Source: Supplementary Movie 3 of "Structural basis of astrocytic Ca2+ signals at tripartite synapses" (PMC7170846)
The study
The authors use super-resolution (STED) and confocal microscopy in living mouse brain slices to examine the fine processes of astrocytes, their contacts with dendritic spines and their calcium activity.

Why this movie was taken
It is the confocal time-lapse from which a second movie, with calcium signals overlaid on a STED image of the dendrite, was made. The sample is an organotypic hippocampal slice from a Thy1-YFP mouse, in which a subset of neurons express YFP; astrocytes were virally infected with the calcium sensor GCaMP6s (brighter when calcium rises). Magenta is the YFP-labelled dendrite with its spines; green is presumably the astrocytic GCaMP6s signal, possibly shown as change after subtraction of an earlier image. Activity is spontaneous, with no drug or stimulus mentioned. Single panel, no scale bar. The printed clock runs from 0 to 299 sec over 300 frames; the methods give 2 Hz for 2.5 min, so the clock may be counting frames.

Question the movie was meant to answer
Where and when do spontaneous calcium signals occur in astrocyte processes near a dendrite, and how are they placed relative to its spines?

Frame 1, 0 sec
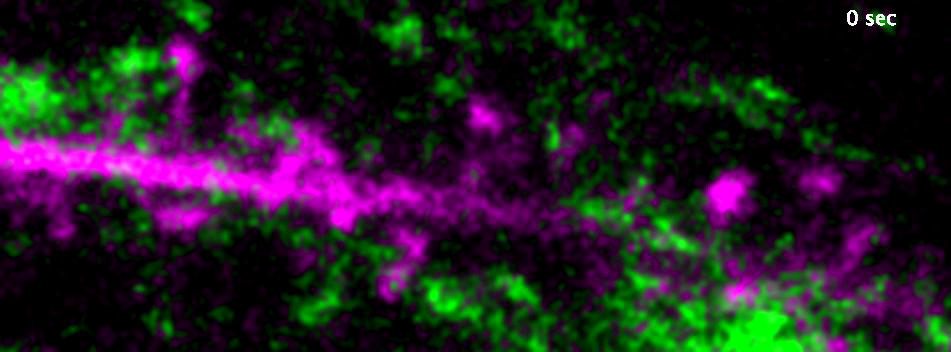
A hippocampal neuron's dendrite, filled with YFP, runs through the fine processes of an astrocyte expressing GCaMP6s. Its spines receive excitatory synapses, and astrocyte leaflets touching spine and presynaptic bouton complete the tripartite synapse, where they clear glutamate and potassium and can sense transmitter. In other work, calcium in these processes rises locally through store release via IP3 receptors, entry across the plasma membrane, or mitochondrial efflux, often without involving the soma. The recording asks where such events arise without stimulation, and whether they sit at particular spines.

At the start, the astrocyte's GCaMP6s signal is patchy rather than cell-wide. It is strong in a patch flanking the brightest stretch of dendrite, extends toward the head of a long-necked spine, and is strongest in a larger patch beyond where the shaft fades, probably as the dendrite leaves the focal plane. Isolated YFP spots there may be spine heads whose necks are too thin or out of focus to see. One frame cannot separate raised calcium from a thicker process holding more sensor, so these patches are not yet events. Confocal resolution also blurs leaflets narrower than about 200 nm, so adjacency to a spine does not prove contact.

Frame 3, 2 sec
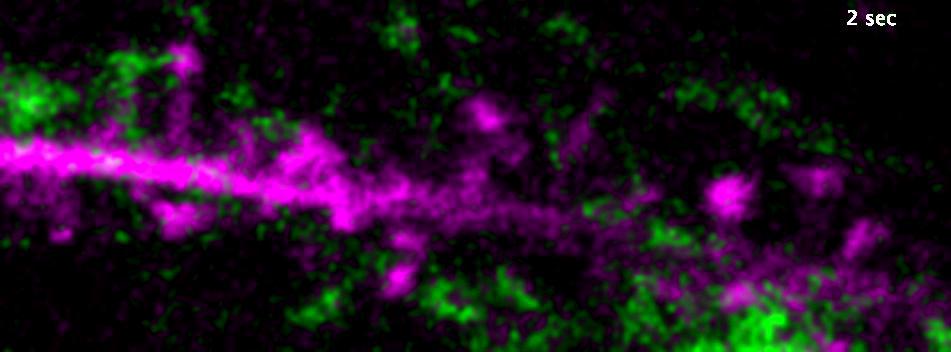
The astrocyte shows no clear local calcium event in this interval. Its GCaMP6s patches stay in place beside the bright dendritic shaft, near the long-necked spine and in the large region beyond the fading shaft, but most become dimmer. Much of that loss has already occurred by 1 sec, in widely separated processes at about the same time and with no travelling front.

That pattern argues against a wave or a microdomain transient ending at one synapse. A calcium fall shared across the cell is possible, but early bleaching or photoswitching of the sensor under the scanning laser is at least as likely, since the YFP signal does not fall in parallel. The persistent patches therefore probably mark, at least in part, thicker processes holding more sensor at resting calcium. The strand reaching toward the long-necked spine's head changes shape only as much as frame-to-frame noise, so it is not evidence of a leaflet growing or of a response to that synapse.

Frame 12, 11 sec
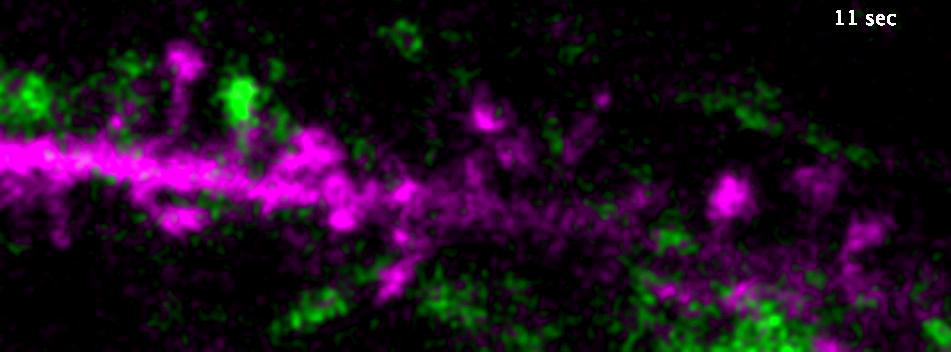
The astrocyte now produces its first convincing local calcium transient. A small process beside the dendrite, between the long-necked spine and the next cluster of spines, holds only faint, flickering GCaMP6s signal until 10 sec, then brightens sharply within one frame. Neighbouring processes, including the strand at the long-necked spine's head, do not brighten with it, which rules out a cell-wide rise, a focus shift or recovery of the sensor.

Because weak signal marked this spot beforehand, calcium probably rose inside an existing swelling rather than in a newly arrived process. The same study describes such swellings, or nodes, as common sites of spontaneous signals. Store release or membrane entry, confined by buffering and narrow connections, could explain the abrupt, compact rise; the movie cannot separate them. A dim tail points toward the shaft, over a hazy YFP protrusion that may be an out-of-focus spine, but neither contact nor synaptic triggering is shown.

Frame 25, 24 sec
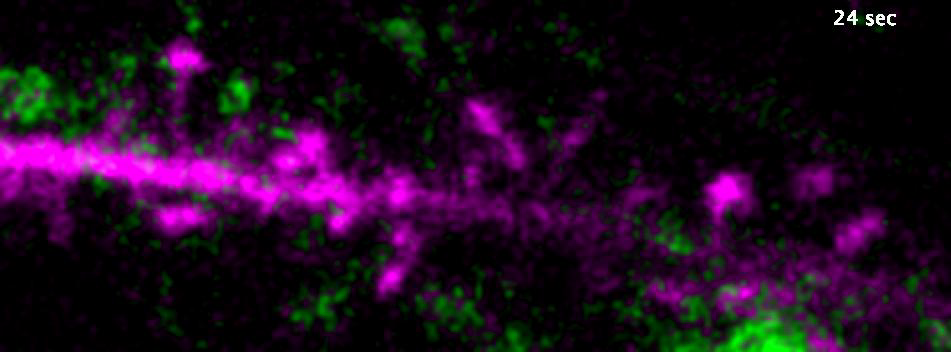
The astrocyte swelling holds its calcium high until about 15 sec, then clears it gradually: GCaMP6s loses half of its rise by about 20 sec and most of it by 24 sec, leaving a small, dim but compact spot in the same place. The abrupt rise and slower decline fit a brief release or entry of calcium followed by pumping into stores and out of the cell, plus diffusion. The paper's overlay version of this recording runs to only 149 sec for the same frames, so half-decay took about 4 to 5 real seconds. GCaMP6s-type sensors lose calcium within about a second (1 to 5 per second at 20 °C, PMC5138832), so most of the tail probably reflects calcium itself.

Signal also reaches two neighbouring sites after the node: one overlapping the shaft, which peaks at 13 to 15 sec, and a small patch beside the next spine cluster, which peaks near 14 sec. Both lie just over 1 µm away and lag by 2 to 4 frames, so calcium may have spread along thin connections, though linked local release is possible. Confocal overlap does not show contact with the shaft or spines. The long-necked spine's surroundings show no matching transient.

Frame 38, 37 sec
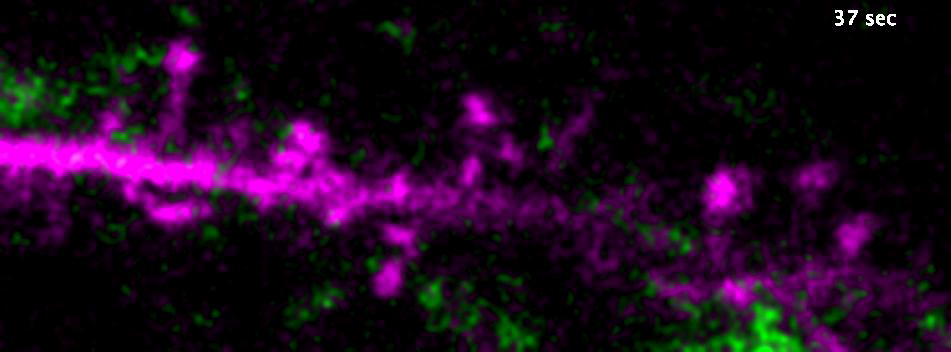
The astrocyte node returns to rest. GCaMP6s still marks a compact swelling at 24 and 26 sec, is back near its pre-event brightness by about 30 sec, and is only a faint speck by 37 sec. The fast rise and long tail fit calcium clearance by pumps and diffusion. No front leaves the node as it fades, and the small patch beside the neighbouring spine cluster lingers to about 31 sec before dimming too.

The strand beside the long-necked spine's head is weak at 30 sec, brighter from 32 to 35 sec, then weaker at 37 sec. This may be a small, separate calcium rise in a perisynaptic process. However, the spines' outlines also shift, so slight focus drift or movement could contribute, and the change is weaker than the node's transient. The spine keeps its head and neck throughout; nothing shows that its synapse triggered the rise. Other patches mostly flicker.

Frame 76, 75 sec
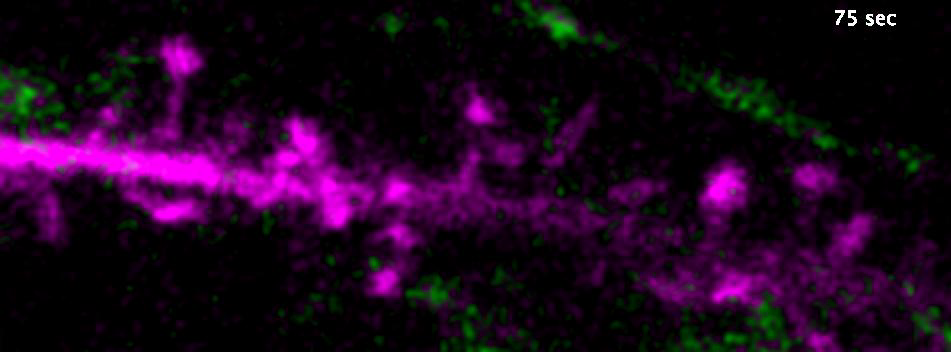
The astrocyte now shows calcium activity in two sets of processes, while the earlier node stays quiet. Near the spine on the opposite side of the shaft, flanking processes brighten modestly from about 50 sec. At 62 sec one strand reaches toward the gap between the spine's head and base, then thins by 69 sec and is nearly gone at 75 sec. This slow, weak rise and fall fits a perisynaptic calcium increase, though small focus shifts could contribute; the spine persists, and neither contact nor synaptic triggering is shown.

The stronger event is in a long, thin astrocyte process running past the spine heads, well away from the shaft. Only faint GCaMP6s signal marks its course from 56 to 69 sec. At 73 sec a swelling at its end farthest from the fading dendrite brightens abruptly within one frame, and the next stretch follows at 74 to 75 sec. Calcium has probably risen along an existing branch, since the YFP-filled spines keep their positions. The order suggests spread from the swelling, but a stretch beyond had already begun to brighten weakly at 71 to 72 sec, so a single origin is not established. Unlike the compact node transient, this event extends along a branch and is not centred on a visible spine.

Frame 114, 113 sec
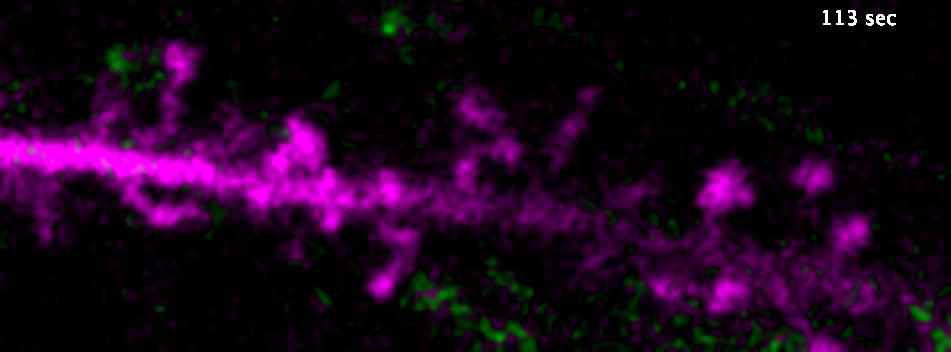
The astrocyte clears the calcium rise in its long branch piecemeal. The stretch farthest from the fading end of the dendrite dims by 81 sec and is nearly gone at 88 sec, while the middle stretch persists to about 94 sec and only specks remain by 107 sec. Staggered decay suggests that segments of one branch handle calcium partly independently, through local differences in release, pumping or volume, though tilt out of focus could contribute.

The patch flanking the brightest dendritic shaft stays strong through 94 sec, shrinks at 100 sec and is almost absent by 113 sec. Since the neighbouring shaft and spines remain visible, a fall in calcium is likely. This weakens the earlier reading that the patch mainly marked sensor at resting calcium.

As it fades, a small astrocyte process beside the long-necked spine's head brightens by 107 sec and persists at 113 sec. No front links the two, so this is probably a separate perisynaptic event; contact and synaptic triggering remain unproven.

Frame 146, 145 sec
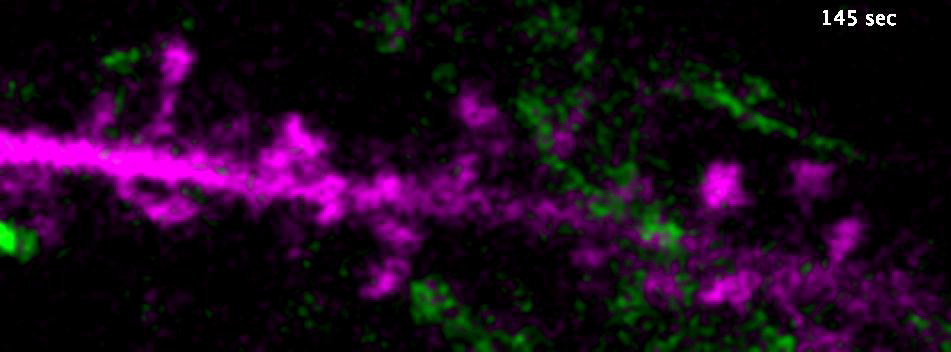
The astrocyte shifts from scattered local activity to a calcium rise across several processes. The first change is compact and brief: at 130 sec GCaMP6s jumps within one frame in a small process against the spine cluster beyond the first node, then fades by about 137 sec. The first node itself stays nearly dark, so this site can act alone. The process flanking the spine opposite the shaft brightens modestly from about 124 sec.

From 141 to 143 sec, signal rises almost together in the long branch active at 75 sec, in the swelling at its end and in a broad, diffuse process crossing the fading dendrite. The paper's STED stack of this field shows these parts adjoining, which fits calcium rising through connected compartments; no front is resolved. Focus, judged from the dendrite, is steady as they rise. Repeated activity along the branch fits a persistent path that recharges its calcium supply.

A compact swelling at the left edge, near a faint protrusion, goes from nearly dark at 144 sec to intense at 145 sec. Processes between it and the others stay quiet, so this is probably a separate event. The process beside the long-necked spine stays weak, arguing against a uniform rise.

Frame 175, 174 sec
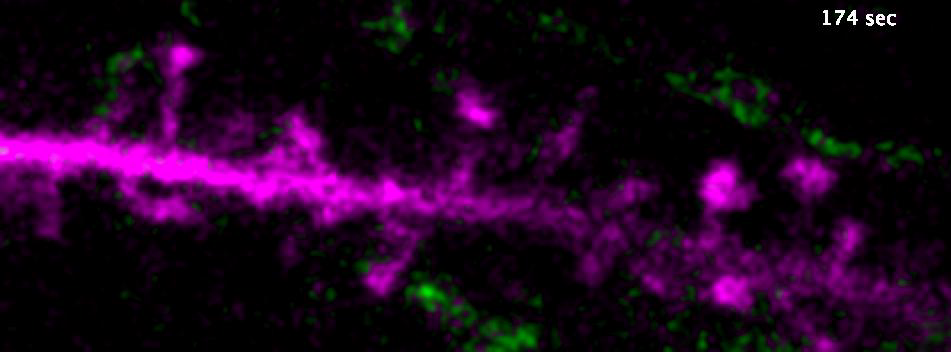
The astrocyte ends its multi-process activity at different rates. The swelling at the left edge holds its GCaMP6s signal until about 149 sec, then loses it, shrinking to a speck by 160 sec and nearly disappearing by 164 sec. Its abrupt rise and slower decline resemble the first node's transient and fit calcium clearance by pumps and diffusion.

The diffuse process crossing the fading dendrite is largely gone by 160 sec. The dendrite's appearance shows a small focus shift during this decline, which may hasten the loss. However, the long branch, at similar or greater distance from the focal plane, keeps its signal while the crossing process fades, so calcium has probably fallen there first.

The long branch's middle peaks around 150 to 156 sec and weakens unevenly to 169 sec, then its far stretch brightens again at 174 sec, too briefly yet to call a new event. Neighbouring compartments that rose together therefore clear calcium on their own schedules.

Beside the long-necked spine's head, an astrocyte process brightens at 150 to 155 sec and weakens by 160 sec, possibly a small perisynaptic rise. The process flanking the opposite spine stays active throughout. Neither shows synaptic triggering.

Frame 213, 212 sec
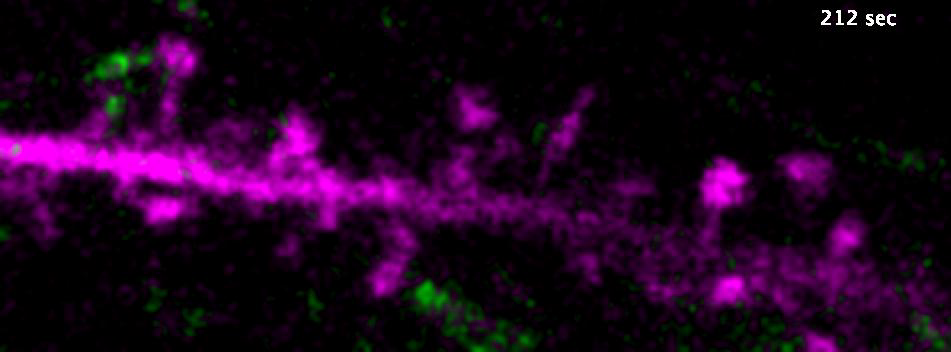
The astrocyte reactivates the process beside the long-necked spine's head, in its clearest calcium rise there so far. GCaMP6s brightens briefly next to the head at 180 sec, fades by 187 sec and is almost absent from 193 to 207 sec. It then jumps within one frame at 208 sec and peaks near 211 sec; by 212 sec it occupies two spots, one near the head and one nearer the shaft, by the tip of a short neighbouring YFP protrusion. The signal returns along the same course, and the spine stays visible at similar brightness, so calcium probably rose abruptly in an existing perisynaptic process rather than drifting into focus. Contact, persistence and synaptic triggering are not shown yet.

The site against the spine cluster that fired at 130 sec brightens again weakly around 190 sec, possibly a small second event. The long branch quiets: its far stretch is mostly dim by 180 sec, while the middle lingers to about 187 sec. The brightening at 174 sec was therefore a brief late fluctuation, not the start of sustained activity.

The process flanking the opposite spine stays bright but fluctuates, dimming mainly in its part farther from the spine. This could be prolonged calcium elevation, or a thicker process holding more sensor.

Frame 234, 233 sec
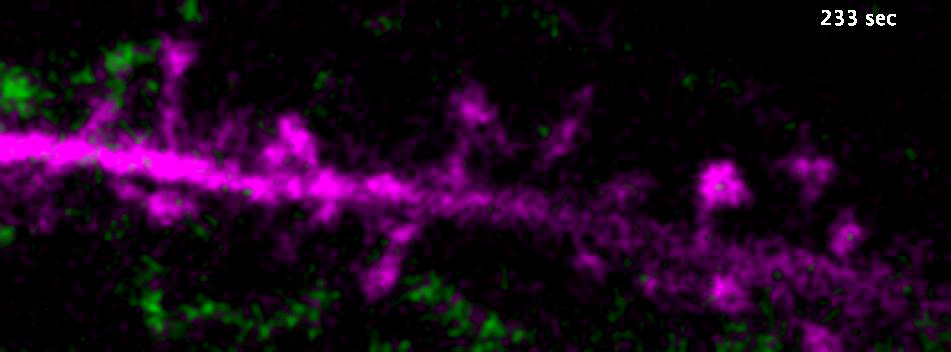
The astrocyte switches on a thin, curved process on the side of the dendrite opposite the long-necked spine. Only specks of GCaMP6s mark it at 212 sec; by 214 sec about half is lit, and the signal then extends toward the spine opposite the shaft, filling the arm nearest that spine by about 222 to 225 sec. This covers roughly 1.5 µm in about 10 frames, some 5 real seconds, while focus is steady. Calcium has therefore probably spread, or been released in sequence, along an existing branch. Most of it runs away from visible spines, but its end approaches the opposite spine along the course of the strand active at 62 sec. Fine astrocyte processes can form loop-like networks (PMC10013067).

Beside the long-necked spine's head, the astrocyte process remains active throughout, though it dips at 219 sec. This strengthens the case for a sustained perisynaptic calcium rise. The spot nearer the shaft is lost by 216 sec and returns only weakly, so calcium may fluctuate separately along the process. Synaptic triggering remains unproven.

At 233 sec the patch flanking the brightest dendritic shaft, dark since about 113 sec, abruptly becomes bright again. This recurrence supports calcium activity in that process rather than resting sensor alone. The process flanking the opposite spine fluctuates and ends dimmer.

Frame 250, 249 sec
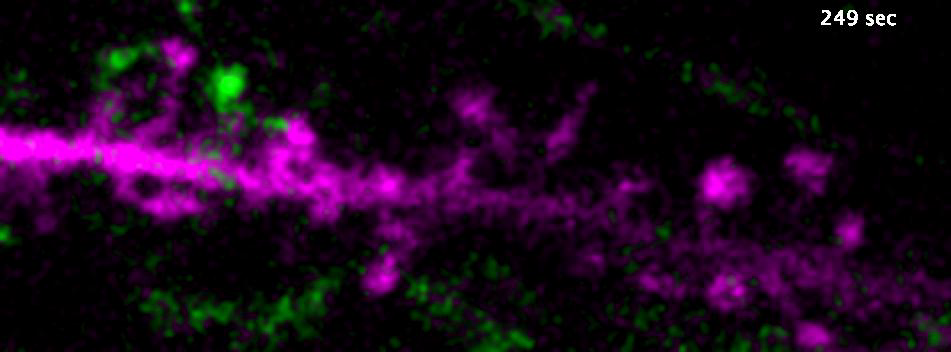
The astrocyte fires again in the node that gave the first transient, between the long-necked spine and the next spine cluster. The node is nearly dark at 236 sec, then intense and compact by 238 sec. A second abrupt rise in the same place supports a persistent swelling that can restore its calcium-release or entry machinery after a long quiet period. This time the decline stalls: GCaMP6s shrinks and dims to 244 sec, then recovers somewhat by 246 to 249 sec, suggesting renewed release or entry before clearance is complete, although slight focus shifts could contribute.

From 238 sec, weaker signal extends from the node toward the shaft and later overlaps it, as in the first event. The patch beside the neighbouring spine cluster also becomes active and peaks near 248 sec, perhaps through limited spread along fine connections. The visible spines persist, but nothing shows synaptic triggering.

Other processes brighten over the same interval. The branch parallel to the dendrite dips near 235 sec and recovers by 240 sec, and a process just beyond the long-necked spine's head strengthens from about 236 sec and stays bright. The process beside that head stays active without a matching jump, so a shared influence cannot be excluded but is not uniform. The patch flanking the brightest shaft fades by 246 sec.

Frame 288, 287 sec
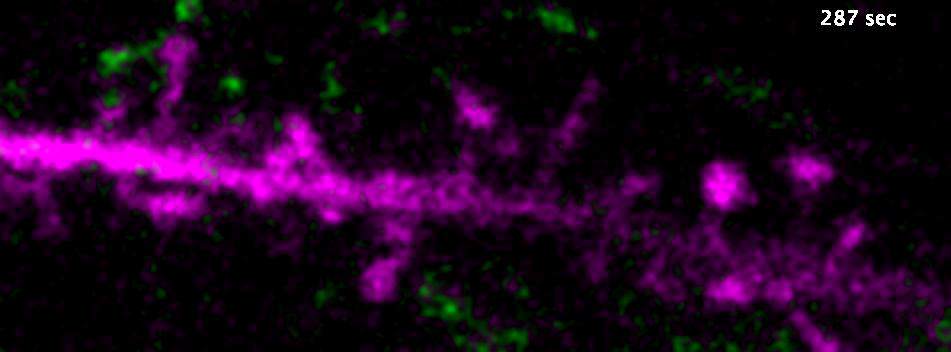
The astrocyte node clears its second calcium rise, then fires a third, smaller time. GCaMP6s is already much dimmer at 255 sec and shrinks to a small, faint spot by 274 sec. The weaker signals toward the shaft and beside the neighbouring spine cluster also largely fade by 268 sec, as expected if calcium had spread outward from the node or risen alongside it. At 278 sec the node jumps within one frame to somewhat under half its second peak, keeps a compact bright core at 281 sec, and is weak again by 287 sec. An abrupt, one-frame rise confined to the same core fits renewed release or entry better than gradual focus drift. It follows the second firing by only about 20 real seconds, so the node can act again soon after clearing.

The branch parallel to the dendrite goes quiet in stages: the part that lit first dims by 255 sec, the arm near the opposite spine lingers to 262 sec, and little remains by 268 sec. Nearby spines stay visible, so calcium probably fell.

The process at the long-necked spine's head dips slightly near 268 sec but stays active, as does the process just beyond that head. At 259 sec another process, at the field's edge far from the shaft, jumps to intense within one frame and fades by about 265 sec, a separate compact event.

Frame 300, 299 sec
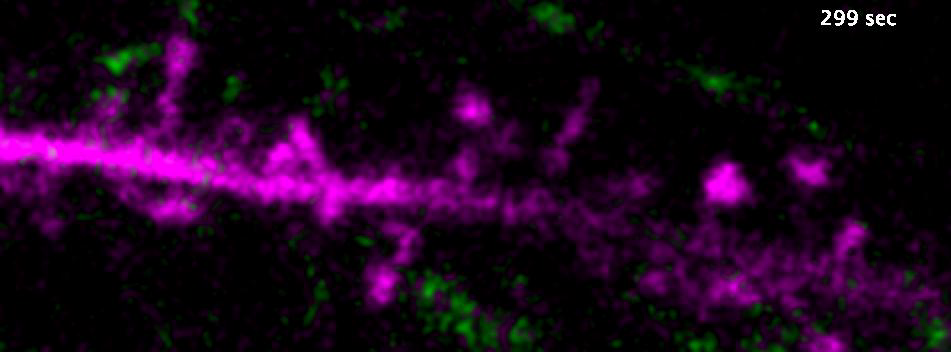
The astrocyte ends the recording with low, local activity as the node between the long-necked spine and the next cluster clears its third, smaller transient. The node's GCaMP6s core, still visible at 287 sec, is dim by 289 sec and then only flickers, without a further firing.

The process beside the long-necked spine's head, and another just beyond it, stay active but fluctuate. The one flanking the opposite spine nearly fades by 293 sec, then recovers from 295 to 299 sec into a broader strand. Because that spine remains visible, a modest renewed calcium rise is plausible, though slight focus drift could contribute. The long branch flickers weakly along its course throughout, and the swelling at its end stays modestly bright, so its brightening at 299 sec is not a new event.

Across the movie, persistent nodes and branches raise calcium repeatedly and largely out of step, suggesting local control. Some lie near spines, others well away; contact and synaptic triggering remain unproven.

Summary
Astrocyte processes surrounding a hippocampal dendrite can raise calcium in small compartments, probably through store release or membrane entry, then clear it by pumping and diffusion. Here a node between the long-necked spine and the next cluster fired abruptly at 11 sec and decayed by about 37 sec, with weaker signal following within a few frames toward the shaft and beside the spine cluster. It fired again at 237 to 238 sec and, less strongly, at 278 sec. A site against the spine cluster fired alone at 130 sec. A long branch past the spine heads lit at 73 to 75 sec and again at 141 to 145 sec, the second time together with a diffuse process crossing the dendrite. A left-edge swelling fired at 145 sec and cleared by 164 sec. The patch flanking the brightest shaft stayed bright until about 100 sec, went dark, and rose again at 233 sec. A curved branch running mostly parallel to the dendrite was active from about 214 to 262 sec. The process at the long-necked spine's head fluctuated, then jumped at 208 sec and stayed active. A process at the field's edge fired at 259 sec. The paper's overlay version of the recording runs to 149 sec, so the printed clock counts frames and real durations are half these.

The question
The movie answers partly. It shows where and when the strongest events occur: compact sites (11, 130, 145, 208, 238, 259 and 278 sec) and thin branches (73, 141 and 214 sec), largely out of step. Most rises are too abrupt to resolve a wave; the clearest spread is along the curved branch, about 1.5 µm in roughly 5 real seconds. Placement relative to spines is mixed. The first node lies between spines, the long branch runs away from the visible shaft spines, the curved branch ends near the opposite spine, and other activity flanks the spine cluster, the long-necked spine's head and the opposite spine. Confocal resolution cannot establish contact, only YFP-positive spines are visible, and synaptic activity is not recorded. Whether spines or their synapses determine event location therefore remains unanswered.

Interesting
The node fired three times, at intervals of about 113 and 20 real seconds, in nearly the same place, the third time at under half strength. It may hold a fixed cluster of release or entry sites that had only partly recovered, though a smaller stimulus would look the same. I am confident of recurrence, not of mechanism. Longer recordings with IP3 receptor knockout or removal of external calcium would test it.

Stretches of the long branch lost calcium signal at different times (81 to 107 sec), suggesting segments separated by narrow connections. The dendrite's focus was steady then, so tilt out of focus is less likely, but confidence is moderate because the signal is weak. Fast volumetric imaging with a calcium-insensitive astrocyte marker, plus photobleaching recovery to measure diffusion between segments, would help.

The large astrocyte patch beyond the fading shaft was intense at first, lost most of its signal by about 75 sec and was nearly absent by 233 sec, while nearby YFP spines remained. The paper's STED stack shows a thick process here spanning many planes, so a small focus shift is an unlikely cause. Calcium may have slowly fallen from an elevated state, but bleaching or display subtraction could explain it. Confidence in a calcium cause is low; a ratiometric sensor and lower laser power would distinguish these.

